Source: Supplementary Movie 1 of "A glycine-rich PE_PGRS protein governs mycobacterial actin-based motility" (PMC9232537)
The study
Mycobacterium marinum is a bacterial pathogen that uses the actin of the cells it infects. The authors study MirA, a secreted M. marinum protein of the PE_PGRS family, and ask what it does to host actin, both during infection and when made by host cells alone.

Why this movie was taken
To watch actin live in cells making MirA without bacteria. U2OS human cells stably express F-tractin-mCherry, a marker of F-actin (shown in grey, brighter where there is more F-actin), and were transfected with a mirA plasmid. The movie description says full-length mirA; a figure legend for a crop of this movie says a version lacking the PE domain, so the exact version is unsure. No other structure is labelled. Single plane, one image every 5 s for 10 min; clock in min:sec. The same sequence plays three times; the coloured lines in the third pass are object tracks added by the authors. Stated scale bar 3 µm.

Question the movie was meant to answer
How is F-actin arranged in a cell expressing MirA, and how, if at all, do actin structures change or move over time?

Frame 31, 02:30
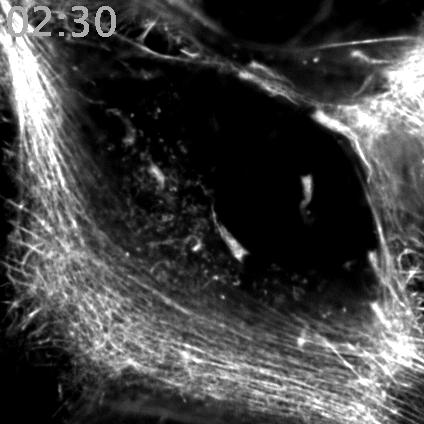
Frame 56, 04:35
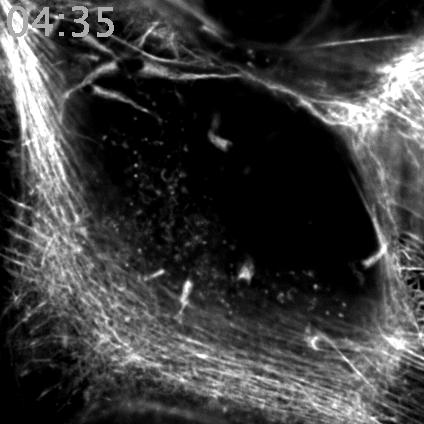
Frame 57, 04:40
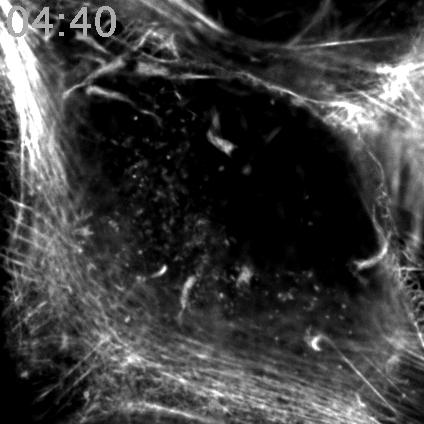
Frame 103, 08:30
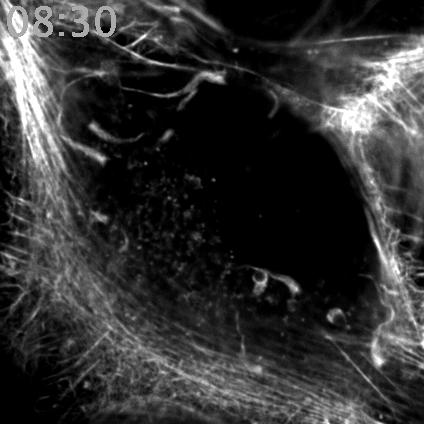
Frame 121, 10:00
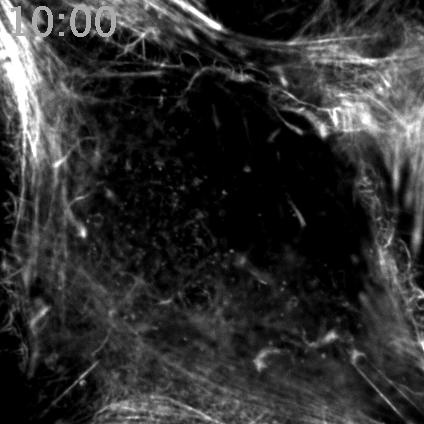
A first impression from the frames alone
Later comets run down the track and leftover tail of an earlier comet. Seen: at 06:00 a thin strand still links the stalled ring to its earlier path. The comet from the lower stress fibres bends onto that line, and its track runs down beside the first one to the ring by 06:30. The comet from the right margin reaches the same junction at about 06:30, then turns down the same short segment by 07:20. Three cargos therefore use one route in open cytoplasm, away from the margin bundles. Inference: a decaying tail may guide or capture later comets, giving trail-following, and may bring cargos together. A hidden membrane or groove could do the same.

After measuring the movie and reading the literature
One actin comet retraces an earlier comet's path
In one cell, a droplet pushed by an actin tail ran down the path an earlier droplet had just taken and into that stalled droplet, while a third turned at the same corner but ran mostly beside the path; whether the old tail, the cell's structure or chance caused this cannot be told from the movie.

Droplets coated with MirA are pushed through this cell by actin comet tails. The question is whether one comet's fading tail steers the next. The decisive test, turning against tail age over many encounters and with nucleus, ER and microtubules labelled, cannot be run on this movie. The test of my own preferred alternative, steering by the edge of the dark area, came out against it or depended on the threshold.

What is seen is one event in one cell. The first droplet stalled as a ring at a corner of the dark area, then moved down about 50 px and stalled again. Of two later comets, one retraced that path, mostly within 4 px and 75-95 s later, merged with a thin leftover strand and reached the ring, which then moved again. The other turned at the same corner but ran 6-10 px to one side, shared only the lower part, and went on past the ring. So 1 of 2 followed closely, not three cargos on one route.

The old tail was patchy by then: debris at the corner, little in the middle, clear signal low down. Half of tail points in this cell lose their signal by 50 s. The second comet began swinging before it touched visible actin, and turned clockwise almost throughout. The first turned at the corner with no earlier comet's tail seen there. Elsewhere a comet came back near an earlier track minutes later with no tail left. These make guidance unnecessary, but do not exclude it.

Several measurements go against my reading too. Persistent clockwise turning holds for 1 of 3 comets. The third crossed the edge four times with little turning, and another comet spent about 90% of its tracked time inside the dark area, so the edge is not a barrier. Reuse with tail signal was commoner at short lags (0.53 at 40-75 s), although fading alone predicts that. The second comet's overlap has post hoc p about 0.01; the third's is 0.08-0.09 with the approach kept.

I put about 55% on coincident courses plus unresolved local geometry, about 20% on tail guidance of some kind, and the rest on a specific hidden track or pure chance. Every cause is untested.

The authors show this event in Fig. 4b and Movie 2 as evidence of motility only. Figs 3 and 5 do not show it. Of papers opened, the baculovirus comet study is nearest outside the source; none found describes trail-following. Movie 3 gave no clear repeat.

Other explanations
(a) Fading tail guides or captures later comets, about 20%. For: magenta's small offset, strand merging, corner debris, ring restarting after contact. Against: weak signal at y 282-286 on arrival; swing beginning before contact with visible actin; green beside rather than on the trail (1 of 2 followed) and overshooting the ring. Movie-wide, tail signal (contrast above 30) is on 100% of points at 10 s, 50% at 50 s, 37% at 60 s, and 21-23% before passage. Of 197 interior reused points, 67 had lags of 200 s or more; fraction with tail signal 20 s before arrival was 0.53 at 40-75 s, 0.29 at 75-125 s, 0.26 at 125-200 s, 0.24 at 200-300 s, 0.10 beyond. The high short-lag value is what fading alone predicts, and is not against guidance; points are correlated and mix margin runs and self-returns, so this is no rate test.
(b) Edge of the dark area steers comets, about 15% (part of the best reading's 'local geometry', narrower). For: near the threshold-10 edge at the turn, magenta lies at +4 to -4 px and the first at -1 to -8 px. Against: green is -3 to -16 px during its turn; the turning test above failed; the contour is rough and threshold-dependent.
(c) Hidden microtubule, membrane or fold, about 15%. No static structure in projections, but only F-actin is labelled.
(d) Chance, about 10%: post hoc p above.
Drift, repeated frames or drawn tracks do not explain it: it is visible in raw frames.

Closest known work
Nearest opened: PMC9232537 (source, passages and figures read): same event shown in Fig. 4b as proof of motility. Left as new: only the description that 1 of 2 later comets retraced a first one's path and met it; no established mechanism.
PMC3891563 (opened, passages): baculovirus comets in cells; undulating paths modelled from filament tethering, straight pushing being unstable. Same: comets bend unaided. Differs: virus cargo, no following of another's tail in passages read.
PMC2699634 (opened, passages): Listeria speed and trajectories; cites Lacayo & Theriot 2004, whose title says motility varies with subcellular location. A guessed id for that paper was not in the open collection, so it remains a lead, untested.
PMC3281059 (abstract only): actin bundles attach to the moved nanofibre in vitro; not another comet's trail.
Nine searches found no comet trail-following; open papers, titles and abstracts only.

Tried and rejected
Edge-steering as the main explanation: dropped after the turning test. My first draft said all three turned within about 5 px of the edge; a check does not support this for the first (to -8) or third (to -16). Automatic dot detection failed because bends look like dots. First reuse count mixed drawn-line flicker with heads; stricter version used. Projections showed no static guide. Movie 5 has no actin.

